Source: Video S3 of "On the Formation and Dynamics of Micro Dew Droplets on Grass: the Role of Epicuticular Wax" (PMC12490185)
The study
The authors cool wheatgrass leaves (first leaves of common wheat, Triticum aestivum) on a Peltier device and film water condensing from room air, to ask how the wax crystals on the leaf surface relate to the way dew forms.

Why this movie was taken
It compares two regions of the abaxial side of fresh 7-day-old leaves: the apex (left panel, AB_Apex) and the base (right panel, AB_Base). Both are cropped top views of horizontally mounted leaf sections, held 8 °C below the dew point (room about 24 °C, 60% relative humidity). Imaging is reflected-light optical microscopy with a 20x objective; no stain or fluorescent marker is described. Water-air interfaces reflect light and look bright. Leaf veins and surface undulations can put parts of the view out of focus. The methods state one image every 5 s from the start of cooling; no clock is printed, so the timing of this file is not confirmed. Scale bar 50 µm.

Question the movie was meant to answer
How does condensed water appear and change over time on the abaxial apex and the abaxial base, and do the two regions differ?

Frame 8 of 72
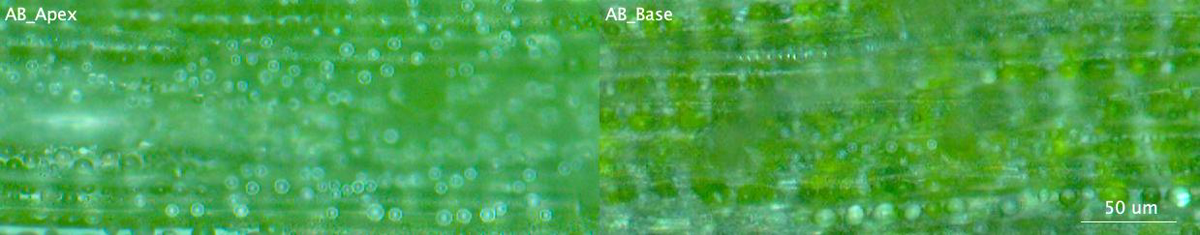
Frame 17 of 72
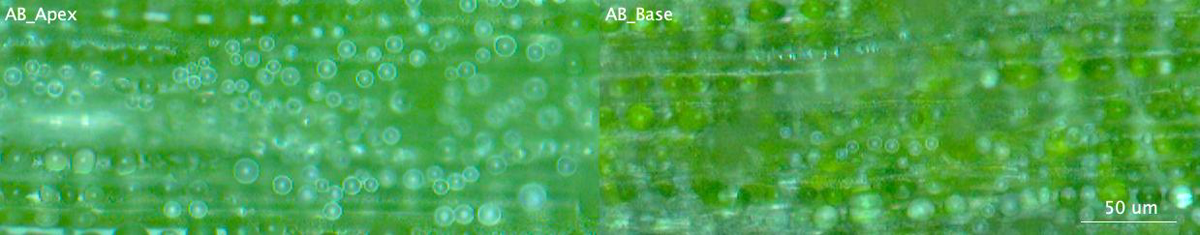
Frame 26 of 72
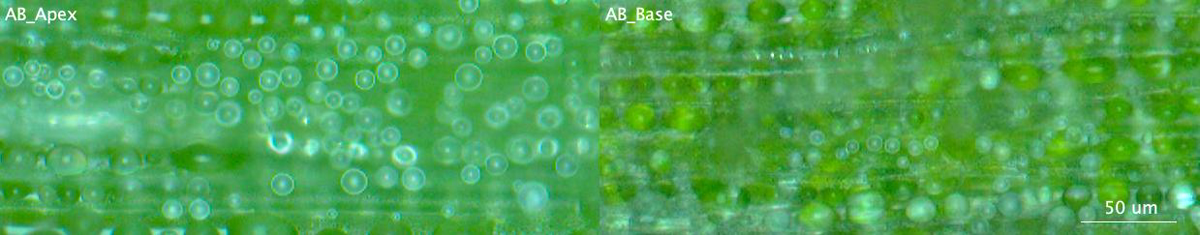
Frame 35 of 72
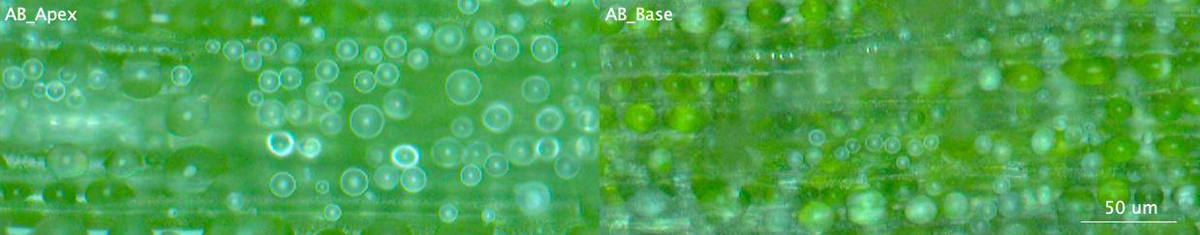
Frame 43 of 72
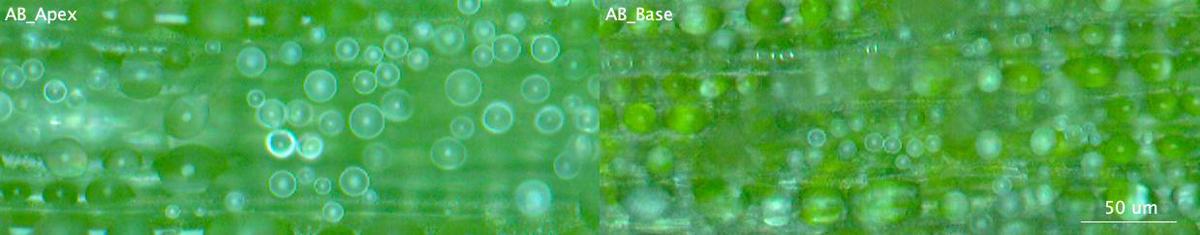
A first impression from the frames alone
A regrown dew bead starts at its predecessor's original birth site and seems to repeat its small drift. Seen: the first bead starts on this file in frame 3. Its centre moves roughly 2 µm toward the upper margin as it widens through frame 49, and it vanishes by frame 51. The bead visible in frame 53 sits about 3 µm from where the old one was last seen, but within about 1 µm of its frame 3 position, then shifts the same way through frame 72. These are eye readings from the contact sheet. Inference: this is a lasting cuticle nucleation site (wax gap, relief or residue) on a locally tilted surface, where a growing near-spherical drop moves its centre along the surface normal. If so, centre drift against radius would map local slope. Nearby second-generation beads match old sites less well (about 2-5 µm, and some have no old partner), so site memory is probably partial. It is stronger than the earlier 4 µm coincidence because birth site and drift both match.

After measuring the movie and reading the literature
Some dew beads regrow at old leaf spots
In one film of a wheat leaf, about a quarter to two fifths of new dew beads began close to where an earlier bead had sat, far more than chance, which suggests that some lasting feature of the leaf surface, not yet identified, helps set where dew forms.

Dew beads on the wax-rich tip of a wheat leaf grow, merge and leave. The first reader saw one new bead start at its predecessor's birth place and drift the same way.

What was not tested comes first: nobody dried and re-wetted this field or imaged the sites by SEM, so what makes a site is unknown.

The pixels support the bead itself. Its centre moves 2.4 µm upward before it vanishes between frames 50 and 51. A new bead appears by frames 52-53 about 0.9 µm from the old birth place and drifts at nearly the same rate per unit radius (-0.55 and -0.62). The leaf moves by less than a pixel after frame 1.

Other beads do it too, but not most. Of 32 hand-listed new beads, 8-9 lie within 2 px of an early bead, against about one expected, and 13-14 within 4 px; 18-19 have no partner. I had seen the early frame when listing them, so I added an automatic test. It gave 6 of 26 within 4 px against 1.9 expected (p = 0.005), and 2 of 26 within 2 px, a weaker result.

Drift repeats in sign in 9 of 11 pairs chosen for matching (r = 0.87). One site clearly reverses. Beads on one cell file share their drift, so it may mark the file rather than the site, and it does not strengthen the case for site memory as the reader proposed. Opposite signs across the field rule out shared motion. Tilt and one-sided pinning cannot be separated.

Water left behind could re-seed a bead, as on microcones (PMC13669210). Yet three long-vacant sites looked bare for at least 30 frames and restarted around frames 53-56, after a clearing at frames 50-51; two came back within about 2 px and one 3.5 px away. This favours lasting places silenced by neighbours, but that cause is inferred and an invisible film remains possible.

The ESEM movie shows its pattern returning, with veins and hidden beads as caveats and one noisy control pair. The other optical apex movie is borderline; the base movie floods.

The paper describes re-nucleation, not repeated sites, in the passages read. Its time-strips in Fig. 5c and SI Fig. S8b show second growth cones on the same lines without comment; Fig. 4 adds nothing on sites. Verdict: a real, partial effect, a new biological case of a known kind, of modest interest.

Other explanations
(1) Water left in the wetted footprint re-seeds the bead. For: shown on microcones (PMC13669210); the focal bead restarts within 1-2 frames. Against: 3 sites looked dry for at least 30 frames, but a film below resolution would pass. About 35% as a contributor. (2) Chance along crowded cell files. Against: row-preserving and local shifts and the automatic test (p = 0.005 at 4 px). About 3% for the whole excess; for any single pair chance remains possible. (3) Leaf or stage motion causes the drift. Against: opposite signs in one field and registration within 0.7 px. About 2%; it does explain a step of about 0.9 px. (4) One-sided contact-line pinning rather than tilt: also predicts repeated drift; not separable here. About 35%. (5) Optical parallax: radial x drift is not seen at most sites, though dx/dr reaches 0.3-0.6 at two. About 7%.

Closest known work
Nearest: PMC13669210 (passages opened). On microcones, partial-Cassie beads jump and a new bead renucleates at the same location from a wetted spot; pure Cassie beads do not. Same: regrowth at the departed bead's place. Left as new here: a leaf surface, a count against chance, three sites that looked dry for at least 30 frames, and centre drift that repeats. PMC5311920 (passages opened): beads prefer tops and edges of textured pillars; the passages read do not treat successive generations. PMC8596129 (searched inside): no match. PMC4726256, PMC11782698, PMC4698694, PMC8187394: search openings only. No leaf paper on repeated sites surfaced in my one leaf-directed search.

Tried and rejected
Automatic linking over all frames and a loose detector (about 450 marks per set) caught static texture and bead rims and were discarded. Backward tracking lost several beads and was replaced by seeded ring fits. One script returned nothing and was rerun in reduced form. Against the reading: S2 borderline; (484,29) reverses its drift and (528,172) has almost none, in either generation; the automatic test gives only 2 of 26 within 2 px before shift correction; same-file beads share drift, which weakens the reader's double-match argument.

